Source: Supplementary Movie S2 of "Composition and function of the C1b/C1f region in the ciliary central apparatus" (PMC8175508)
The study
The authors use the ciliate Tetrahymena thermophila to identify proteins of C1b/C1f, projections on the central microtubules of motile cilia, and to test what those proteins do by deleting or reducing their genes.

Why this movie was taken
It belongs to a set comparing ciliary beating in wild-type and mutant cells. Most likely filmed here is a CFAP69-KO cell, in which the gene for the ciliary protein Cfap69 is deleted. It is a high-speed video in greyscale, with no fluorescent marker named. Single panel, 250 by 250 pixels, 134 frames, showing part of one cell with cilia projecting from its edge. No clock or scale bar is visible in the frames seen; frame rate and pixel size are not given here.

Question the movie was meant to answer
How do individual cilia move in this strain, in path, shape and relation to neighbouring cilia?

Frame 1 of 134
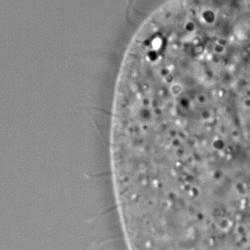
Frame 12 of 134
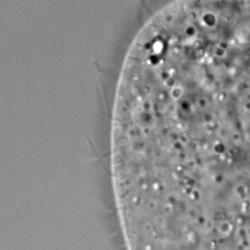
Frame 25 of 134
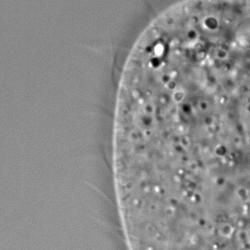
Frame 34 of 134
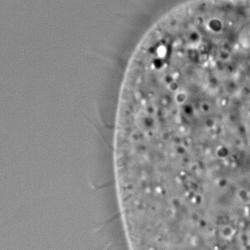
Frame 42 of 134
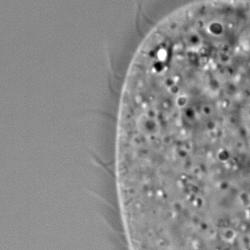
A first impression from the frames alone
Neighbouring cilia on one cell run at nearly two-fold different rates, with the slow ones between faster ones. The lowest clear cilium repeats in about 17-18 frames and the upper flank and rounded end in about 15-20, while the mid-flank cilium takes 23-27 and the one below it 27-36. The slowness is therefore not a smooth gradient along the cell. All share one cytoplasm and bathing fluid, so a global signal such as ATP or calcium cannot easily explain it. Differences between axonemes, such as age, assembly completeness or uneven central-apparatus defects, are plausible, as is belonging to different ciliary rows. Whether it is a mutant trait is unknown without matched wild type.

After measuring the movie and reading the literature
Neighbouring cilia on one cell beat unequally
On one Tetrahymena cell, probably a CFAP69 mutant, three of five traced cilia repeat their stroke about every 16-19 video frames while two adjacent mid-flank cilia take about 23 and 28-30, and the slowest one stalls during two of the three crossings seen with its neighbour.

What cannot be said comes first. The wild-type clip gave no measurable period, no frame rate was found, only one cell was tested, and contact was judged in a flat projection. Whether the spread is a mutant trait, and what causes it, are therefore untested.

The observation itself holds. After stabilising the cell and unwrapping its edge, each clear cilium leaves its own zig-zag line. Of five traced cilia, the rounded-end one (A) repeats in about 16 frames and the lowest (G) in 18, while two mid-flank ones, D and E, take 23 and 28-30. All three complete E cycles are longer than every cycle of A, F and G by guided tracking. Unguided tracking supports E's slowness but moves its first reversal and loses cycles of F, so the fast lower neighbour F rests on guided tracing and on the visible kymograph. Some spectra in parts of the D, E and F ranges gave other periods.

Rates are not fixed. D went from 17 to 24-26 frames, and F ranged from 14 to 23. Permanent differences between axonemes can be part of the cause but not all of it.

Frames show E crossing F three times. In two of the three, E's base nearly stops on meeting F. In one complete downstroke without crossing, E moves quickly and its cycle is shortest. Yet in the third crossing E approached without slowing, in a later separated downstroke E slowed anyway, and E's crossing-free cycle still exceeds G's. E's reversals coincide with F's in four of four by guided tracking and three of four unguided, but the distant pair D and A gave an equally good timing score among 20 comparisons. I therefore favour collision as one contributor, at under even odds.

The probable SPEF2A-coDel movie has one cilium near 29-31 frames among others near 20, but different trackings disagree. No other movie could be tested.

The source paper says that neighbouring cilia of these mutants frequently collide, and Fig 3A draws their rotatory path; no rates appear in what I read. I did not open Word supplement 2 or view the supplementary pages as images. The closest result is the same laboratory's CFAP91-KO study, where neighbours behave differently, lose metachrony and collide, affecting waveform and frequency; RSP3B-KO cilia also differ between neighbours and cycles. What remains is a measured single-cell example, probably lacking C1b, of a known kind of defect. Longer calibrated recordings of wild-type and mutant cells, scoring cycle length with and without crossings, would decide how much is collision.

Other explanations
1. Fixed axonemal differences (age, uneven C1b loss) as main cause, about 25%. For: E slower than G even without a crossing; G very regular. Against as sole cause: D changed from 17 to 24-26 and guided E from 31-35 to 25 within one record. TEM in the paper says C1b 'shorter or missing', never tied to single cilia. Untested.
2. Wider sweep, different row or depth, about 20%. For: D and E have base excursions of 13-24 px, against 7-11 px in A; G is 10-17 px. Direction of cause unknown.
3. Merged cilia or tracking error producing the slow traces, about 10%. Against: continuous ridges and E's shaft followed by eye in frames 5-12, 38-49, 68-109. For: E's first trough depends on the tracker and parts of its range give shorter spectral periods.
4. Global ATP or calcium change alone: cannot give different simultaneous rates. A lengthened from 13-14 to 16-17 frames while G stayed at 17-19.
5. Drift or focus: corrected; focus changes remain visible as contrast reversals but cannot easily give different periods at once.

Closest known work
Nearest: PMC9776847 (passages opened), same laboratory, Tetrahymena CFAP91-KO: 'neighboring cilia frequently exhibited different beating behavior', lose metachrony and 'collide affecting both ciliary waveform and frequency', 4-16 Hz against about 42 Hz in wild type. Same phenomenon and the same proposed role of collision; differs in gene (radial-spoke base, not C1b). Left as new: only per-cilium cycle lengths and stall frames in one probable C1b-less cell. 
PMC12399478 (passages opened): RSP3B-KO, lower frequency, and waveform and amplitude inconsistent between neighbours and between cycles. 
PMC7987202 (opened): CCDC113-KO, lower frequency and amplitude. 
PMC6208767 (opened): same laboratory's methods, 200 frames/s; not shown to apply here. 
PMC3973360 (opened): two flagella of one Chlamydomonas cell with 30-40% different intrinsic frequency, and phase slips. 
PMC8175508 (source): states collisions.

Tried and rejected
Fixed rate per cilium (D changes). Contact as the only cause (slow phases without crossing; one crossing approach without slowing). Timing lock of E to F as proof of contact (D-A scores equally). Wild-type comparison by autocorrelation (finds no period where beating is visible, so uninformative). Kymographs of the 24- and 34-frame movies (too short). Strip-only tracking of F, and of G at strong smoothing (loses visible cycles).

